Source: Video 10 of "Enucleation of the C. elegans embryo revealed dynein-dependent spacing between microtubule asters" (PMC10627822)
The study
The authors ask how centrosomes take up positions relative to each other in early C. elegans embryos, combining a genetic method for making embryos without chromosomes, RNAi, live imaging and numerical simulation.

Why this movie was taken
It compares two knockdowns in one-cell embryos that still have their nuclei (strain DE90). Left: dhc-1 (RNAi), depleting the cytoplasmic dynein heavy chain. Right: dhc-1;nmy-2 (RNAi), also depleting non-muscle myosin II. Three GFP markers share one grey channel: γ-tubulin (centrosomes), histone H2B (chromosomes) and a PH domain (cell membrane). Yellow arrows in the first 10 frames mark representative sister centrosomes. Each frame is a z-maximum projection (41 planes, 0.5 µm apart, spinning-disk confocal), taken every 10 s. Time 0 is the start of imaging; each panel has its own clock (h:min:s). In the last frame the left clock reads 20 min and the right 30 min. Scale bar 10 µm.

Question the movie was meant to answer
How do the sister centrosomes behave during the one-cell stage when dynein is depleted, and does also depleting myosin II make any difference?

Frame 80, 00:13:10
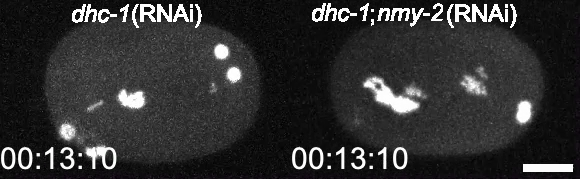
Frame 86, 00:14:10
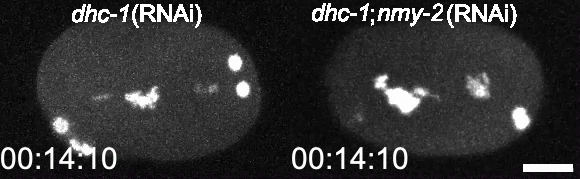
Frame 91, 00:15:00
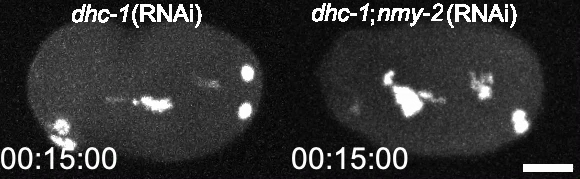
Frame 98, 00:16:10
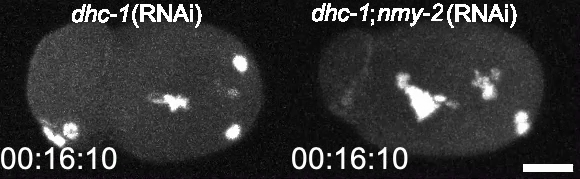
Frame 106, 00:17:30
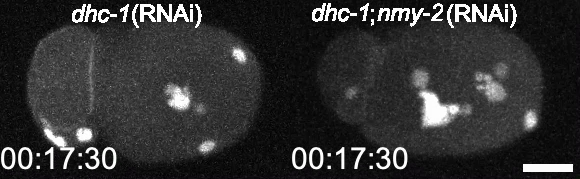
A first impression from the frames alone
Late long-range posterior movement of anterior chromatin toward the centrosomes, with dynein depleted and with or without myosin depletion. The notes log this piecemeal as 1 to 4 µm shifts, but together it is one large movement. Pronuclear migration fails before mitosis. From about 13 min the anterior chromatin then travels posteriorly, by my estimate around 10 µm or more in each embryo. In the double knockdown nearly all chromatin ends in the posterior half beside the centrosomes, leaving the anterior empty. The movement starts before any partition is visible, so the membrane cannot be the sole cause. Its presence in the double knockdown argues against myosin-driven cytoplasmic counterflow as the only motor. Inferred candidates are residual dynein acting on large late asters, kinesin-driven cytoplasmic streaming, microtubules from the reforming nuclei, or incomplete myosin depletion.

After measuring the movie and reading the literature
Chromosomes drift to the rear without dynein
In two of two worm embryos with the motor dynein depleted, chromosomes stranded at the front drift 12 to 16 µm toward the rear around cell cleavage; the cause is untested, but the embryo meant to lack myosin still starts to cleave, so myosin-driven flow cannot be ruled out.

The tests that would fix the cause could not be run: cytoplasmic texture was too noisy to track flow, although the same method followed chromatin, and there is no microtubule or myosin readout. What follows is a solid movement with an inferred cause, in two embryos, one per condition.

Without dynein, the egg's chromosomes stay at the front, away from the sperm's centrosomes. Later they travel backward, in 2 of 2 embryos. In dhc-1(RNAi) the main maternal mass moves 12.5 µm (frames 67-103), from 34% to 65% of embryo length; in dhc-1;nmy-2(RNAi) 15.8 µm (frames 70-134), from 23% to 60%. Both edges move, so it is not a change of shape, and paternal chromatin moves differently, so it is not a shift of the embryo. The dhc-1 centroid later retreats about 6 µm, mostly because reforming nuclei spread forward.

Movement begins before any visible furrow, but modestly: centroids move about 3 µm, and the more conservative edges only 1.2-1.6 µm. The faster phase coincides with anterior expansion and furrowing. The reader is right that a partition is not the sole cause: in the double, chromatin outruns the partition over frames 99-134.

The argument against myosin is weak. The double-knockdown embryo still forms a lobe, an indentation and a partition, visible in the published Fig 6A. Some contractility remains; that it is leftover NMY-2 is inference. My best guess (about 50%) is central return flow balancing the anterior-directed cortical flow known at cytokinesis. In the double at frames 70-95, centrosomes slide forward along the cortex as chromatin moves back, and one dhc-1 centrosome does so at frames 92-103. Against this, both dhc-1 centrosomes move backward with the chromatin at frames 77-92, and the double's pair returns backward after frame 95. Microtubule coupling (about 20%) stays open.

No opened movie (0 of 3) contains a comparable embryo. The source paper explains late centrosome separation by cytokinetic flow and plots only centrosome distance; the chromatin drift is visible in Fig 6A but not discussed in the passages read. What is left as new is a measured companion movement, plus a caution for this one embryo: lost centrosome separation need not mean that contractility and internal transport are gone. Yolk-granule tracking with verified myosin loss in several embryos would decide.

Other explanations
1. Shoving by the ingressing partition: about 5%. Tested in the double: over f99-134 the partition moves 11.4 to 15.4 µm while chromatin goes 26.6 to 33.9 µm, its trailing edge staying about 10-13 µm ahead; motion also begins before a partition is visible in 2 of 2 embryos. Displacement of cytoplasm by furrowing without contact is not excluded. After f134 the partition does advance further (kymograph).
2. Microtubule coupling of chromatin to late asters, by residual dynein or another motor: about 20%. For: in the double, chromatin and centrosomes approach at f70-95; in dhc-1 centrosomes and chromatin both go posteriorly at f77-92. Against: in dhc-1 the near paternal chromatin barely moves while the distant maternal mass does. No microtubule marker.
3. Kinesin-driven streaming, or microtubules from reforming nuclei: about 5%. Untested; the motion starts before nuclei reform.
4. Whole-embryo shift, rotation or reshaping as sole cause: under 5%. Position changes by 31-37% of length and objects move differently. Roll about the long axis was not tested in 3D.
5. Segmentation: accounts for part of the first 1-2 µm and most of the late dhc-1 'reversal', not the main drift, where both edges move.
The remaining ~15% is unassigned.

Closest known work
PMC10627822 (source; opened at passages plus a 12,000-character block): nearest. Same embryos; late dynein-independent, nmy-2-dependent CENTROSOME movement credited to flow. Left as new: the measured chromatin drift, and persisting furrowing in the double embryo shown.
PMC9799973 (opened at passages): anterior-directed actomyosin cortical flow at cytokinesis; dhc-1 depletion gives a posterior spindle and enhanced ECT-2 asymmetry. Differs: cortex, not chromatin or return flow.
PMC6063732 (opened at passages): cortical flow into the first cytokinetic ring, more from the posterior side. Differs: no chromatin drift, dynein present.
PMC5838244 (opened at passages): female pronucleus as a drag probe; the passages returned did not cover dhc-1, nmy-2 or cytokinesis.
PMC6803361, PMC5117871: search listings only. Gönczy 1999 and Hird & White 1993: cited in papers read, not opened.

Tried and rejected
Bulk flow by patch correlation: chromatin control gave clear shifts (+3 to +10 px per 30 s), background gave low, inconsistent peaks; uninformative, not evidence of no flow. Real reversal of dhc-1 chromatin after f103: rejected as mostly growth or spreading by edge tracking. Partition travelling with and pushing the chromatin: rejected for f99-134; the line finder at f84 and f89 did not find the partition and was ignored. Drift and reshaping: corrected with both ends. Top outline lies behind the title text, so left furrow depth was not measured; furrow onset there is by eye. Replication: no suitable movie among 3 opened. Literature searches found no report of chromatin drift after dynein loss; titles and abstracts only, open literature only.

